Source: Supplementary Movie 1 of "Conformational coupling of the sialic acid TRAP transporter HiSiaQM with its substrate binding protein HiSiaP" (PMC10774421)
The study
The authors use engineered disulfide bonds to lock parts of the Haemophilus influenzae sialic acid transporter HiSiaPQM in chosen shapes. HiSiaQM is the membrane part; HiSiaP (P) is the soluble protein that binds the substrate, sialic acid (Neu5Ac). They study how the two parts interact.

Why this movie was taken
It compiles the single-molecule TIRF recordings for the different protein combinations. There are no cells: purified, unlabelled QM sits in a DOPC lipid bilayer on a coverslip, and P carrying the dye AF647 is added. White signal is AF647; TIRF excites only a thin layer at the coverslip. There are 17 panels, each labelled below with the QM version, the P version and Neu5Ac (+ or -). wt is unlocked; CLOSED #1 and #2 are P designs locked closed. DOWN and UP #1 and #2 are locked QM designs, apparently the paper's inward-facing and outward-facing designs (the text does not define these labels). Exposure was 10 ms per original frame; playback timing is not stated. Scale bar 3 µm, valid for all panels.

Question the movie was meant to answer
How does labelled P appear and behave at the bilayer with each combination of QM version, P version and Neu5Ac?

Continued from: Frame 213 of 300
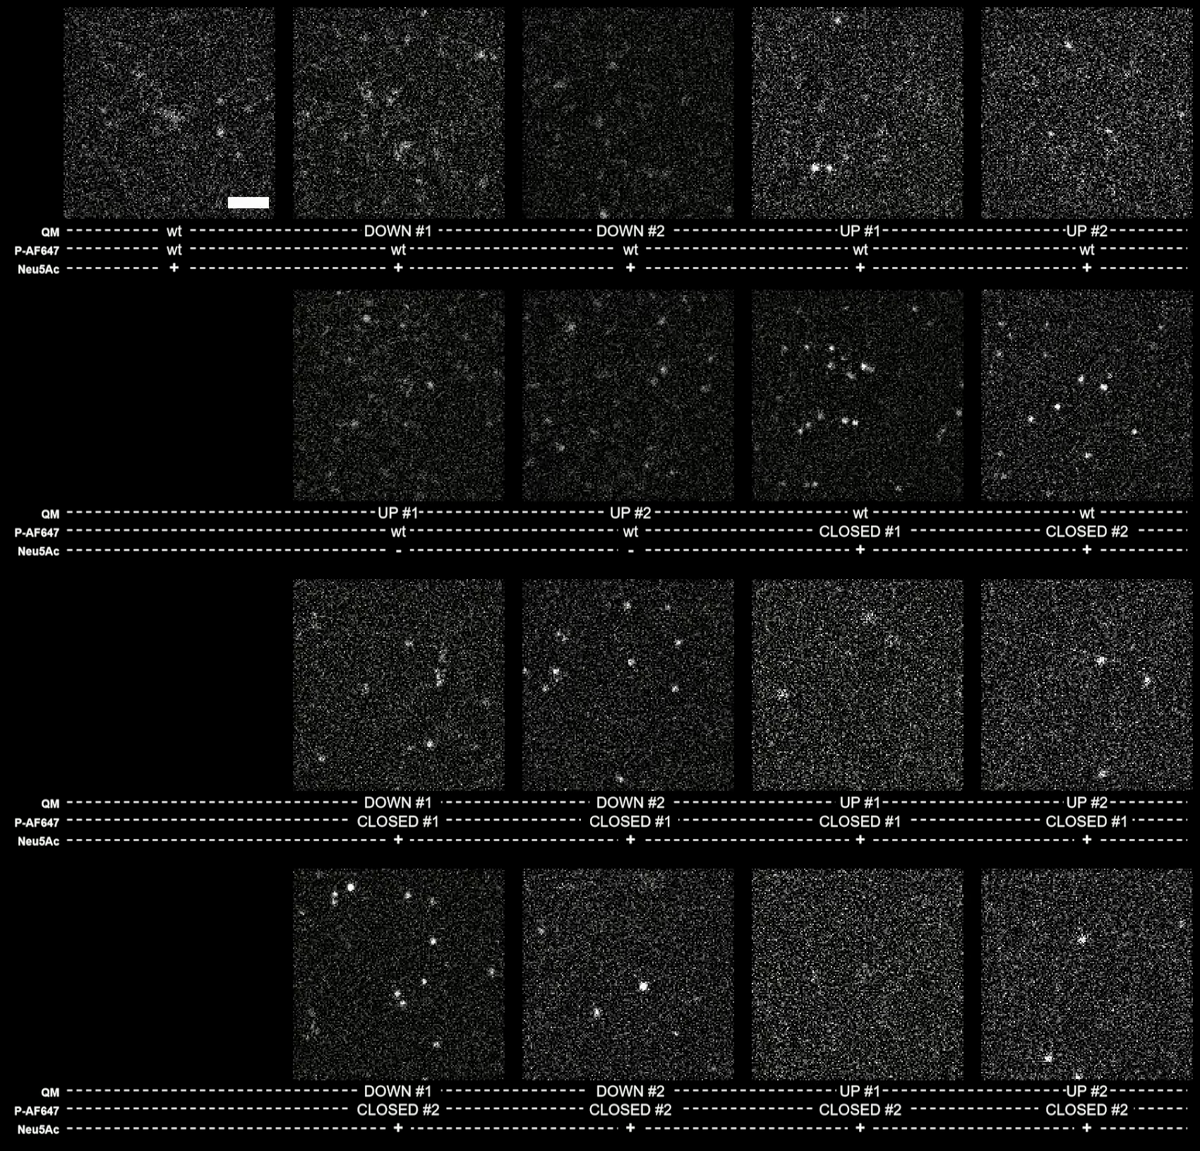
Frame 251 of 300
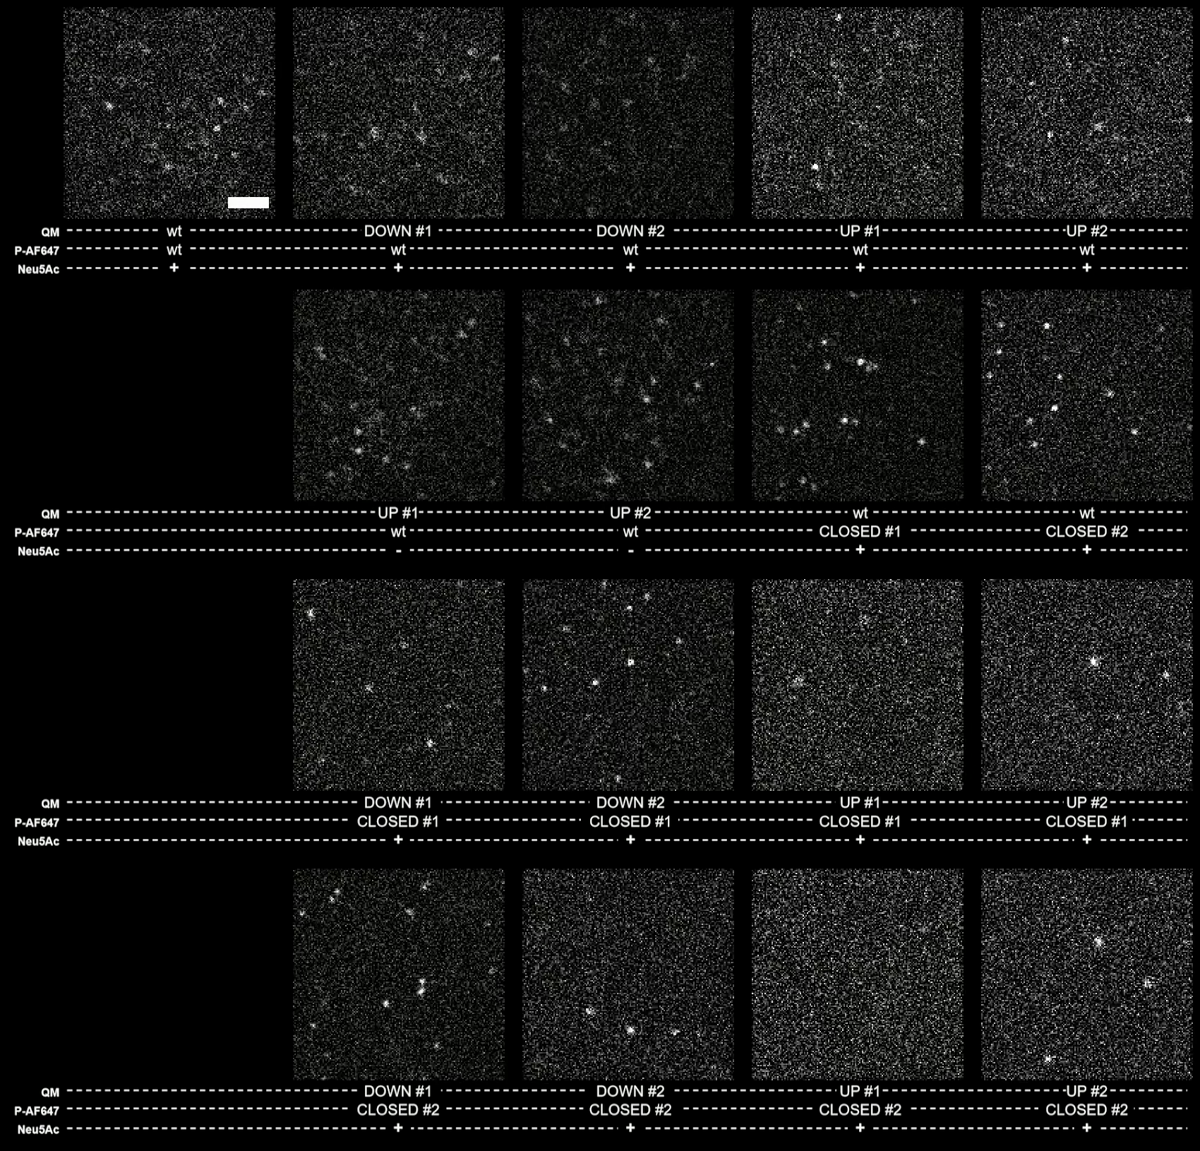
Closed P on wt QM is a population held together by long stays and replacement. The close CLOSED #1 pair stays put while the row above it thins and a new molecule appears. CLOSED #2 keeps several sites but gains spots elsewhere. On DOWN QM the picture is uneven: CLOSED #1 on DOWN #1 loses its elongated group while other molecules persist, and CLOSED #2 on DOWN #2 loses its brightest molecule near the end after more than a hundred frames, by release or bleaching. The bright spot that then stands out nearby was already present and has only moved.

Over UP #1, broad CLOSED #1 signals hold two nearly unchanged sites, so P loosely tethered or slightly out of focus fits. CLOSED #2 is essentially absent there. On UP #2, one CLOSED #1 and one CLOSED #2 each shift just over a micrometre beside stiller neighbours, supporting mobility in the bilayer.

Sugar-loaded wt P on UP #1 loses one of its pair, by release, bleaching or movement, while the other stays fixed. Without Neu5Ac, wt P still turns over on both UP designs, though a few UP #2 sites stay occupied.

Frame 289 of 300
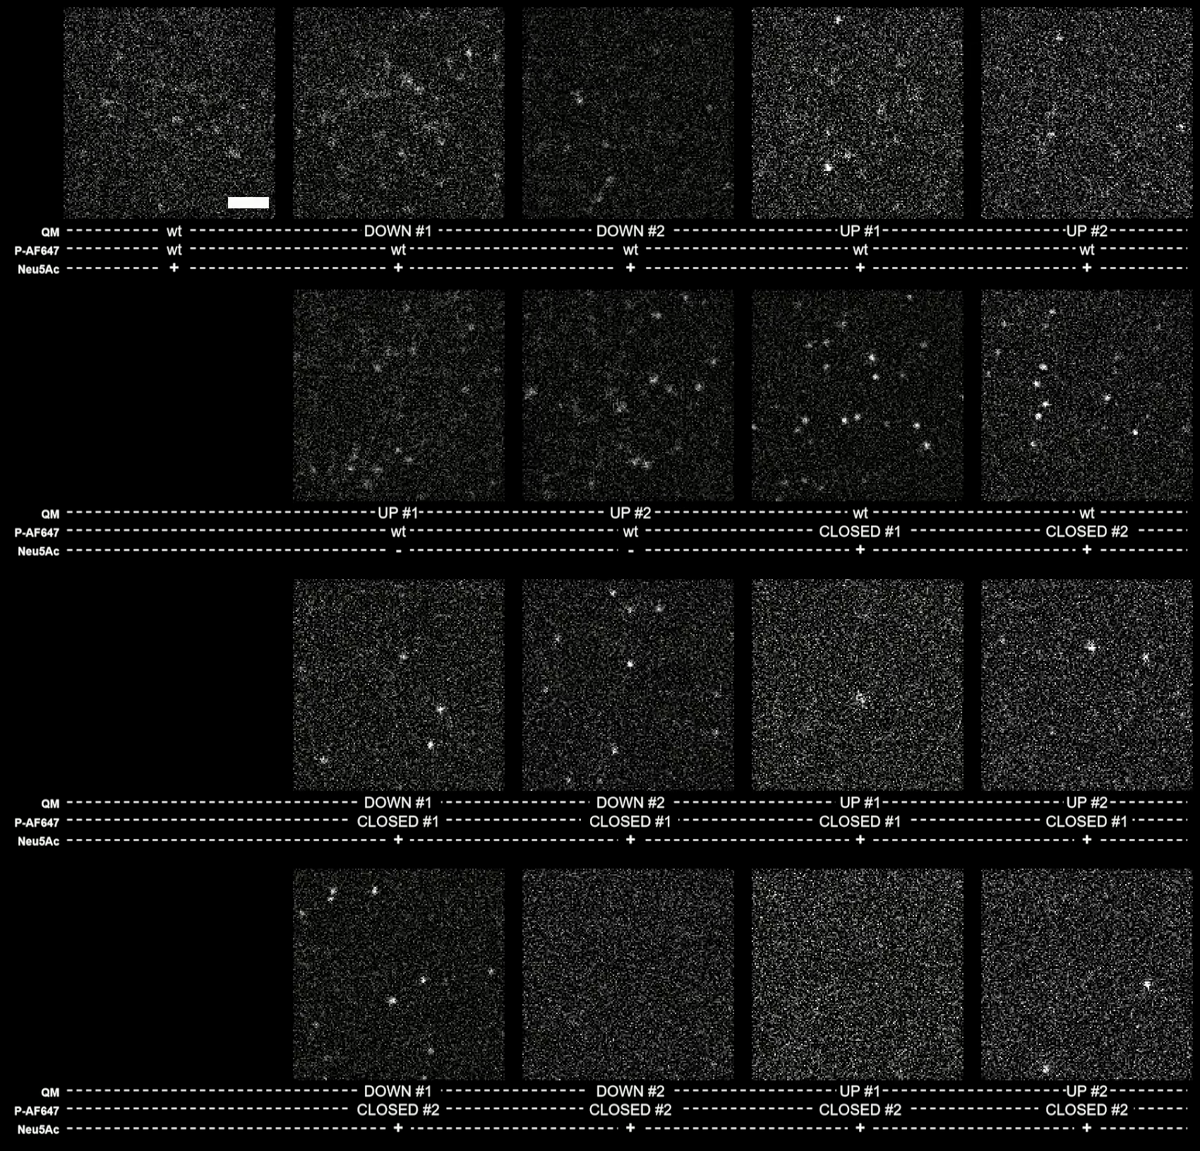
Closed P has left one of the DOWN surfaces, so holding there is not indefinite. CLOSED #2 empties from DOWN #2 early, its last molecules disappearing one after another within about six frames. Arrivals also nearly stop there, so bleaching of bound P is not enough; the supply of visible P, or the imaging there, may have changed. UP #1 is therefore no longer the only design nearly bare of CLOSED #2. Over DOWN #1, CLOSED #2 stays, but a close pair opens from about 0.7 to 2.8 µm while a neighbour is lost, as mobile P–QM complexes would. Wt QM remains the most occupied: the CLOSED #1 pair holds, and CLOSED #2 forms a row of several persistent molecules.

Over UP #1, a broad CLOSED #1 signal progresses almost 5 µm across the bilayer in small steps and without a gap, while a second keeps its site. Mobile tethering, on QM or lipid, fits the traveller better than adsorption. The lower sugar-loaded wt P there also ends almost a micrometre away, while another stays fixed.

Without Neu5Ac, a bright wt P contact on UP #1 is quickly lost, whereas UP #2 keeps many P signals despite turnover.

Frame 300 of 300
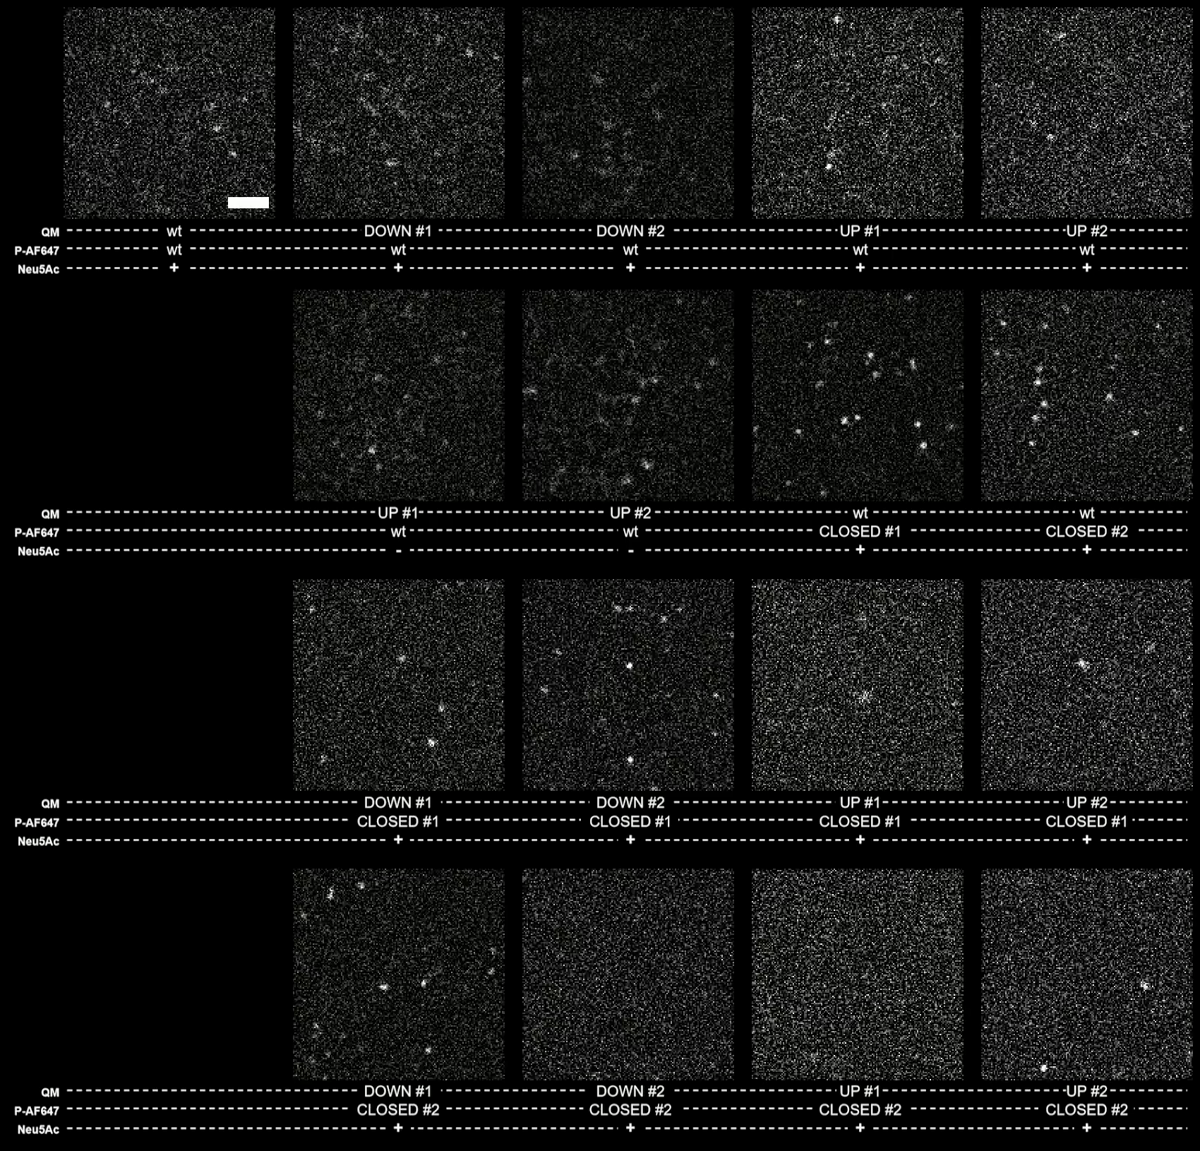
Closed P ends the recording most numerous on wt QM, though fewer molecules remain than at the start. The close CLOSED #1 pair and the CLOSED #2 row keep their sites. On DOWN #1, one CLOSED #2 shifts about a micrometre beside a steadier neighbour, whereas DOWN #2 remains essentially bare of CLOSED #2 yet well occupied by CLOSED #1. My early closed-P preference for DOWN therefore needs that exception, and loss of visible P could have caused the late emptiness.

On UP #2, one CLOSED #1 molecule holds, then drifts about 1.5 µm near the end, which suggests diffusion with QM or lipid. UP #1 keeps a broad CLOSED #1 signal and a fainter second one that flickers at its site.

Sugar-loaded wt P keeps two fixed sites on UP #1. Without Neu5Ac, dim wt P keeps turning over on UP #1, while several UP #2 sites stay occupied. Open P docking is likely to explain part of this, since wt P with Neu5Ac is far scarcer on the same UP designs, but without a QM-free bilayer the movie cannot exclude nonspecific contact.

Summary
HiSiaP captures Neu5Ac and docks on QM, which carries the sugar across the membrane. In related work, closed P fits inward-open QM, and open P fits a model of outward-open QM (PMC9352664). Disulfides freeze those shapes here, so each panel tests one P–QM pairing. Times are frame numbers because playback rate is not stated.

In frames 1–5, closed P gave about 35–44 compact spots per field on wt QM and 19–37 on DOWN, but only 5–7 on UP, broad ones chiefly on UP #1. Wt P with Neu5Ac gave 19–26 on DOWN and 9 on UP; without Neu5Ac it gave 31–33 on UP. Closed P held its sites about as long on DOWN as on wt QM, except CLOSED #2 on DOWN #2, which emptied at 251–257. Bound molecules also moved: a CLOSED #2 pair on wt QM merged (18–25) and later separated to 2.5 µm (96–137), as P riding mobile transporters would. Spots thinned in every panel, often by half or more by frame 300, probably in part through bleaching.

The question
The movie answers this partly. Closed P appears as many compact, persistent, slowly mobile spots on wt and DOWN QM and is scarce on UP (frames 1–5, 25, 66). Sugar-loaded wt P is also more abundant on DOWN than UP, but leaves DOWN sites sooner than closed P; some of its few UP spots may be adsorbed. Without Neu5Ac, wt P is three to four times as abundant on the same UP designs: mostly short contacts on UP #1, but several sites occupied almost throughout on UP #2. This fits closed P preferring DOWN and open P preferring UP. General stickiness of wt P is a poor explanation, since adding Neu5Ac goes with far fewer spots on the same QM. In the companion movie, P on UP #1 also roughly doubles after oxidation and falls sharply after reduction, so that contact depends on the disulfide lock. Without a QM-free bilayer or matched P and QM densities, sticking cannot be fully excluded, nor release separated from bleaching.

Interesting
First, sugar-loaded wt P stays about as long on wt QM as closed P does (43% of sites occupied 32 frames later, against 47–49%), but not on DOWN (18–25%, against 26–47%). Native QM may change shape together with P, while frozen DOWN loses P once it reopens. Confidence is low, since labelling, contrast and bleaching may differ. Dwell times at several Neu5Ac concentrations, corrected for bleaching, would test this.

Second, closed P on UP #1 looks broad, and one CLOSED #1 signal travelled almost 5 µm (251–289). Fast motion cannot be the whole cause of the blur, because a CLOSED #2 spot that barely moved for 52 frames was just as broad. P tethered on lipid or QM, with some defocus, fits. Confidence is low. Tracking P and QM in two colours, with a QM-free bilayer and checked focus, would tell.

Third, closed P thins in several panels without full replacement, and new arrivals become rarer in most of them. Bound P may exchange slowly, so bleached molecules leave sites optically dark but occupied, or labelled P may run out. Confidence is low, because the free P supply is unknown. Varying laser power, or adding P in a second colour afterwards, would separate these.

